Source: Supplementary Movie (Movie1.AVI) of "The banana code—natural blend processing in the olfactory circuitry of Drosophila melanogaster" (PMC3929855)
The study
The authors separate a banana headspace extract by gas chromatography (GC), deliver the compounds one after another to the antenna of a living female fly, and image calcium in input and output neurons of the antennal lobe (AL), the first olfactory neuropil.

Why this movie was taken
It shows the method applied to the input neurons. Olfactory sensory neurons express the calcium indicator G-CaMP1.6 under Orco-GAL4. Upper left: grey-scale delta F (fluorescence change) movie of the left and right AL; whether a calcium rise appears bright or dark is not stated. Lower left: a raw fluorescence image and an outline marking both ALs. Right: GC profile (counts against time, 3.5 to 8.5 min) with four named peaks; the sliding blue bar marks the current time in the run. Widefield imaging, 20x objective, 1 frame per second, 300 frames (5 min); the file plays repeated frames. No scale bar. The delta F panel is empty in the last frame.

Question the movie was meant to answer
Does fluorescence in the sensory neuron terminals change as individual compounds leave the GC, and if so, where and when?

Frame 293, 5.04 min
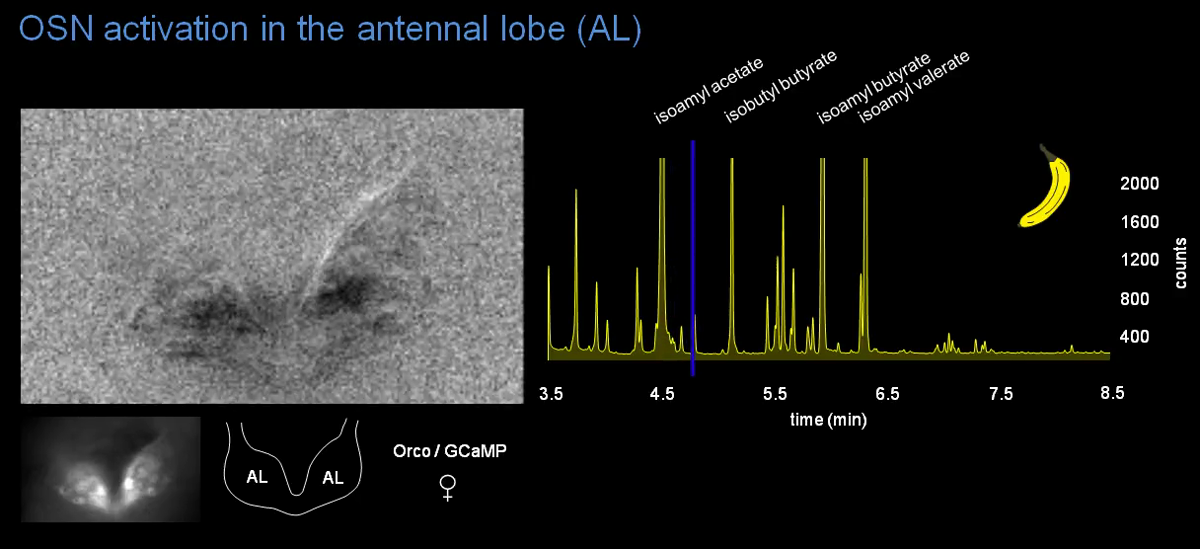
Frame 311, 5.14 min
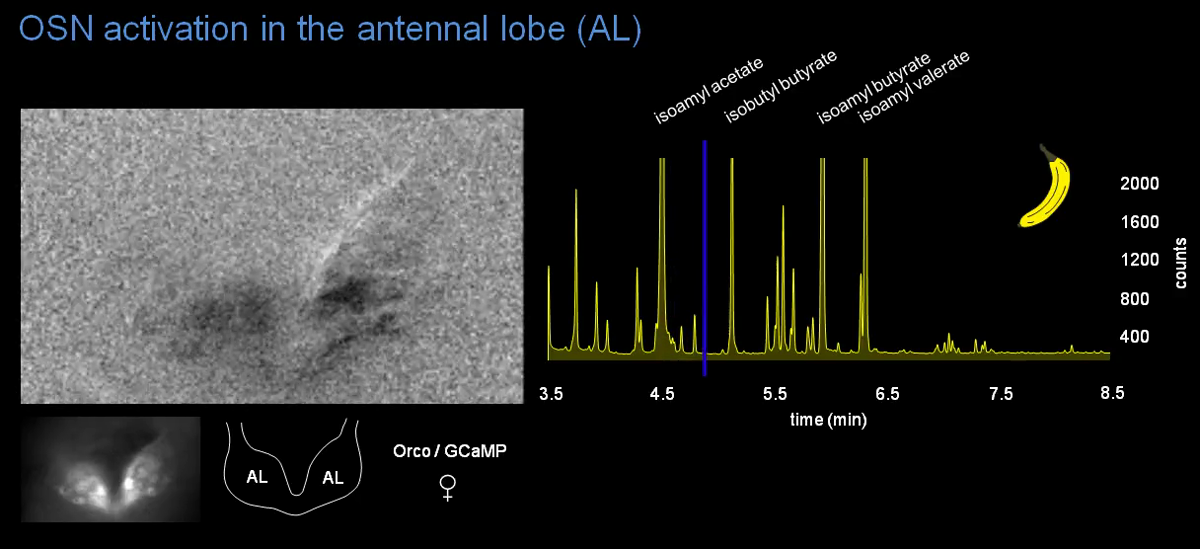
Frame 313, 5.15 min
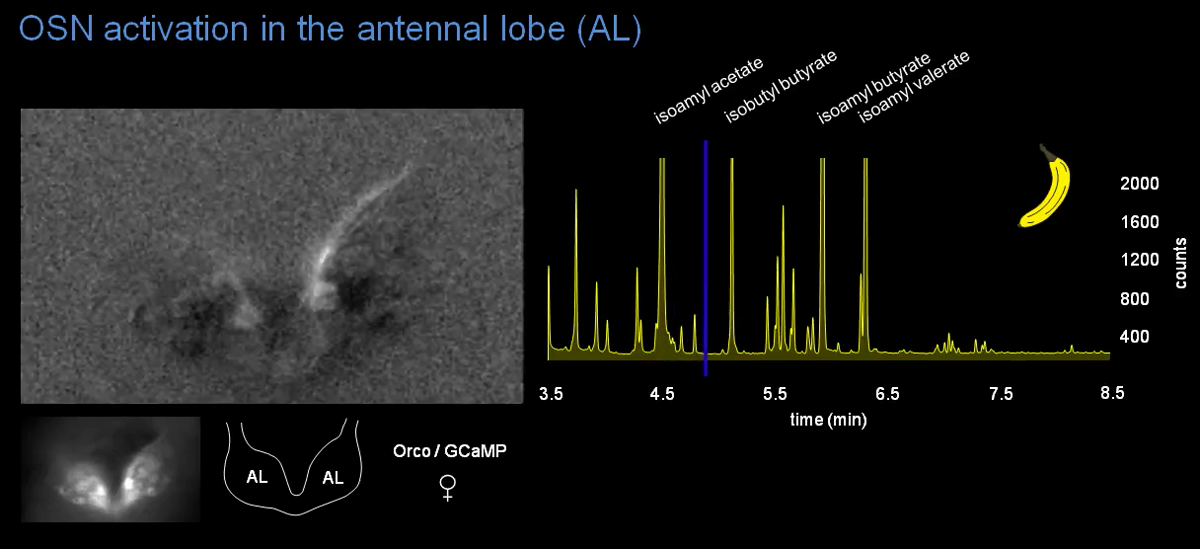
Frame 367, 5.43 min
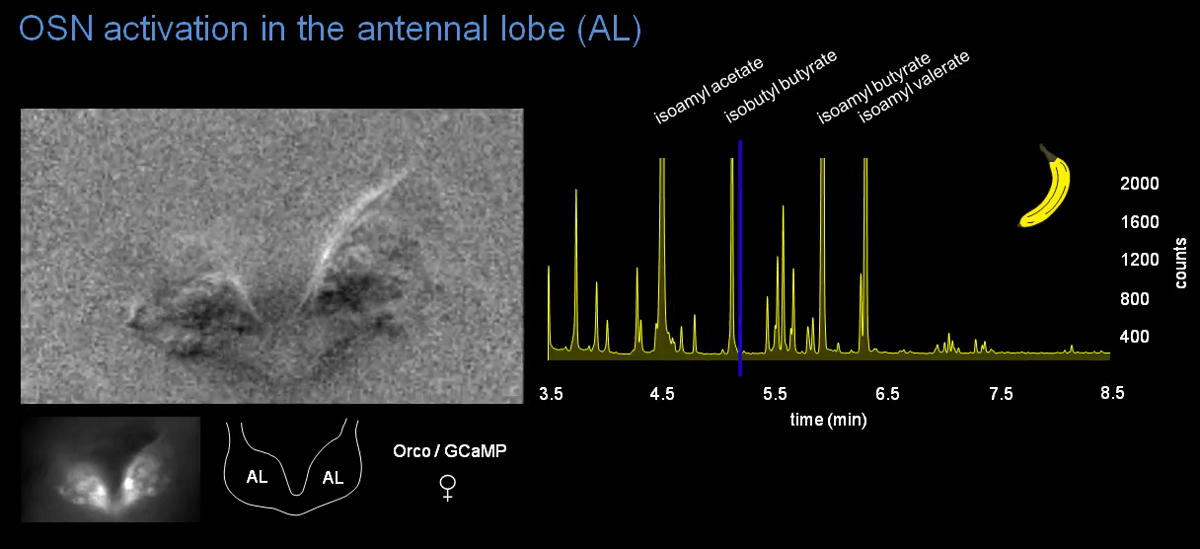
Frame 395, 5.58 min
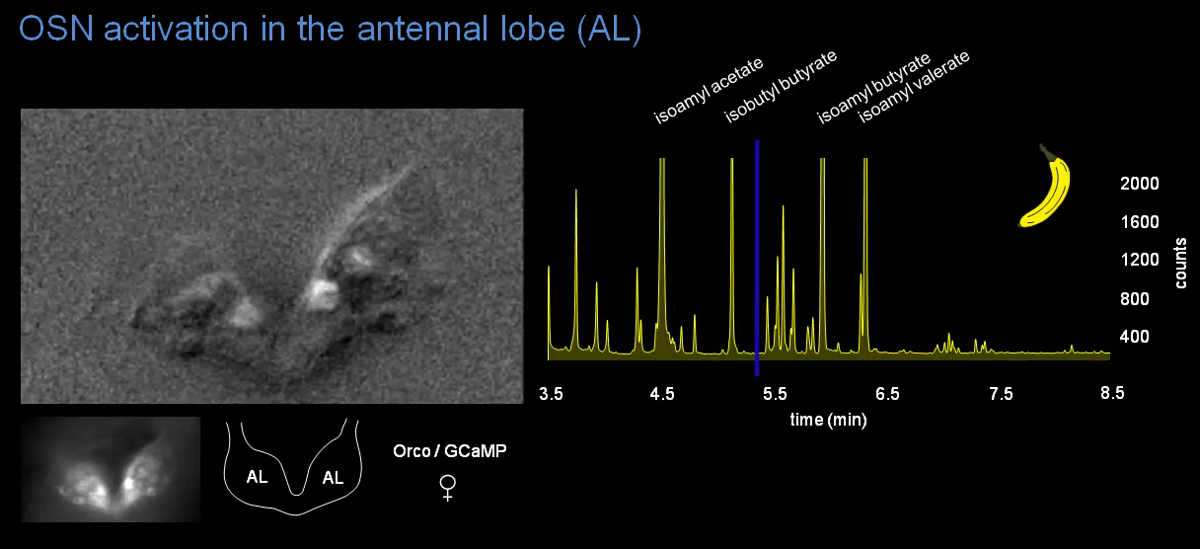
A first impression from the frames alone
Strong mirrored bursts occur where the GC trace shows no clear peak. Near bar 4.9 the medial pair rose from a dark baseline within about one imaging step, six or seven seconds after the last peak and about 14 s before the next ester. Near 5.36 it fired again together with another receptor class. Established knowledge: most sensory neurons project bilaterally, so one antenna's burst is copied to both lobes and bilaterality does not prove an odour. Synchrony across a whole sister population is harder to get by chance, and the 5.36 burst would need two receptor classes firing together. Inference: undetected trace volatiles acting at very low dose on broadly sensitive receptors, or a shared non-odour drive such as airflow, antennal movement or non-synaptic coupling in the antenna.

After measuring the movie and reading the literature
Fly smell neurons respond without a detector peak
In one recorded fly, two flashes of particular smell neurons came when the chemical detector drew no peak, and published five-fly averages show bumps at both moments, so traces too faint for the detector are the likeliest cause, although no odour-free run was available to prove it.

What is missing comes first. No odour-free chromatography run, no fly-by-fly traces and no chemical identification are available, so the cause is inferred. There is one movie of one fly.

The flashes themselves are real. With contrast normalised, the medial pair, DM2 on the paper's map, jumps within one second at 4.90 min and again at 5.36 min, the second time with an upper outer pair that best fits VM5. The first reader did not separate a larger event at 4.98 min in the pair just above, DM5. The same event detector found nothing in 40 background discs. Some movement accompanies the first burst, but not noticeably the second.

Of 18 DM2 events, exactly two lie more than three seconds from a displayed peak: these two. Across five traced pairs, 8 of 46 events do so. The detector line is flat under both bursts to about 0.3 pixel.

The best evidence for odour is repetition. Figure 2's five-fly averages have DM2 peaks at both times, and DM5's largest sensory-neuron peak at the third. Two of three relative heights resemble the movie's, where a one-fly accident should shrink about fivefold; the 4.90 burst is smaller in the average. DM5 output neurons in other flies also rise; DM2 output neurons give no clear support. Figures 4 and 5 show wide spread between flies, so how many flies responded is unknown, and the movie fly may be among the five.

Other measurements weigh against confidence. Alignment of events with displayed peaks is marginal for DM2 (p=0.09 at 2 s, 0.047 at 3 s) and absent for the DM5-like and VM5-like pairs (p=0.53, 0.86); only the central pair aligns clearly. Small mirrored events also occur late in the run, at 7.63, 7.97 and 8.15 min, although a DM5 average peak matches the first of these.

I put about 80% on undetected compounds, including about 12% for column or solvent contaminants. A shared non-odour drive is less likely, because only some classes rise and the times recur; a timed change in the GC flow is not excluded.

The principle is known. Paoli and colleagues traced a fly response to a 0.0006% impurity, and Luedke and colleagues saw one invisible to the detector. The source paper plots the events in Figure 2 but restricts analysis to peak-matched changes. All six figures were opened; none discusses them. What remains new is small: these particular unmatched responses in a banana run. Compound names suggested by retention index are untested leads. Blank runs and enriched fractions at 4.90, 4.98 and 5.36 min would decide.

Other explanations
1. Shared non-odour drive (airflow, antennal movement), about 7%. For: left and right rise together; small late events; no blank run. Against: at burst 2 only two of five traced pairs rise, and bumps recur at these times in averages. A timed flow or temperature change in the GC would also recur and is not excluded.

2. Spontaneous bursts or non-synaptic coupling, about 5%. For: axons are bilateral, so mirroring is uninformative; late DM2 and DM5-like events. Against: recurrence in averages.

3. Movement, focus or display scaling, about 4% for the glomerular spots. For: bright nerve edge at frames 313-329 and at 7.63. Against: compact spots on both sides; burst 2 has little nerve change (1.9 units); 0 events in 40 background discs.

4. Misaligned chromatogram or slow clearance of a displayed peak, about 4%. For: alignment used landmark peaks and the drawn profile may not be this fly's run. Against: 16 of 18 DM2 events lie within 3 s of a peak, though shifted times already give 73% on average.

5. Column bleed or solvent impurity instead of banana, about 12%, inside the leading explanation. Hexane and air puffs were recorded, but no blank GC run is shown.

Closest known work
Nearest opened: PMC5490255 (Paoli et al. 2017). GC-coupled calcium imaging in flies; 0.0006% ethyl acetate, at the low end of flame-ionisation detection, explained an Or42b response. Same: a fly neuron reports an eluate the chemical detector misses. Differs: commercial chemicals, one receptor, compound identified and tested.

PMC11891828 (Luedke et al. 2025, opened in part): an Or92a response to an unknown contaminant "not visible in the FID trace" (n=5). Differs: pure odorants.

PMC3929855 (source, opened): plots the events without comment.

Left as new: only that two DM2 events, one with a VM5-like partner, and one DM5 event in a banana run lack a drawn peak; no new principle.

Not opened, search listings only: PMC3499765, PMC12458127. Stensmyr et al. 2003, cited by the source, was not found.

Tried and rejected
- Constant bar lag: disfavoured, not excluded. My earlier statement that matched events fall within 3 s was partly circular; the shift test is the fair version: DM2 p=0.047 at 3 s and 0.09 at 2 s; DM5-like and VM5-like not aligned (p=0.53, 0.86).
- Display scaling: rejected by background normalisation and 0 events in 40 background discs.
- Global drive: disfavoured by flat lateral-low and central traces at burst 2.
- A quiet late period as a blank: fails partly; small mirrored events at 7.63, 7.97 and 8.15. The banana drawing hides the chromatogram around 7.7-8.1 min.
- Hidden small peak under each burst: none above about 0.3 px.
- Direct digitising of Figure 2: not possible in the sandbox; times and heights read by eye.
- PN DM2 near 5.36-5.4: ambiguous with the butyl butyrate response.
- Whether the movie fly is one of the five averaged: unknown; if it is, the OSN average is not fully independent.

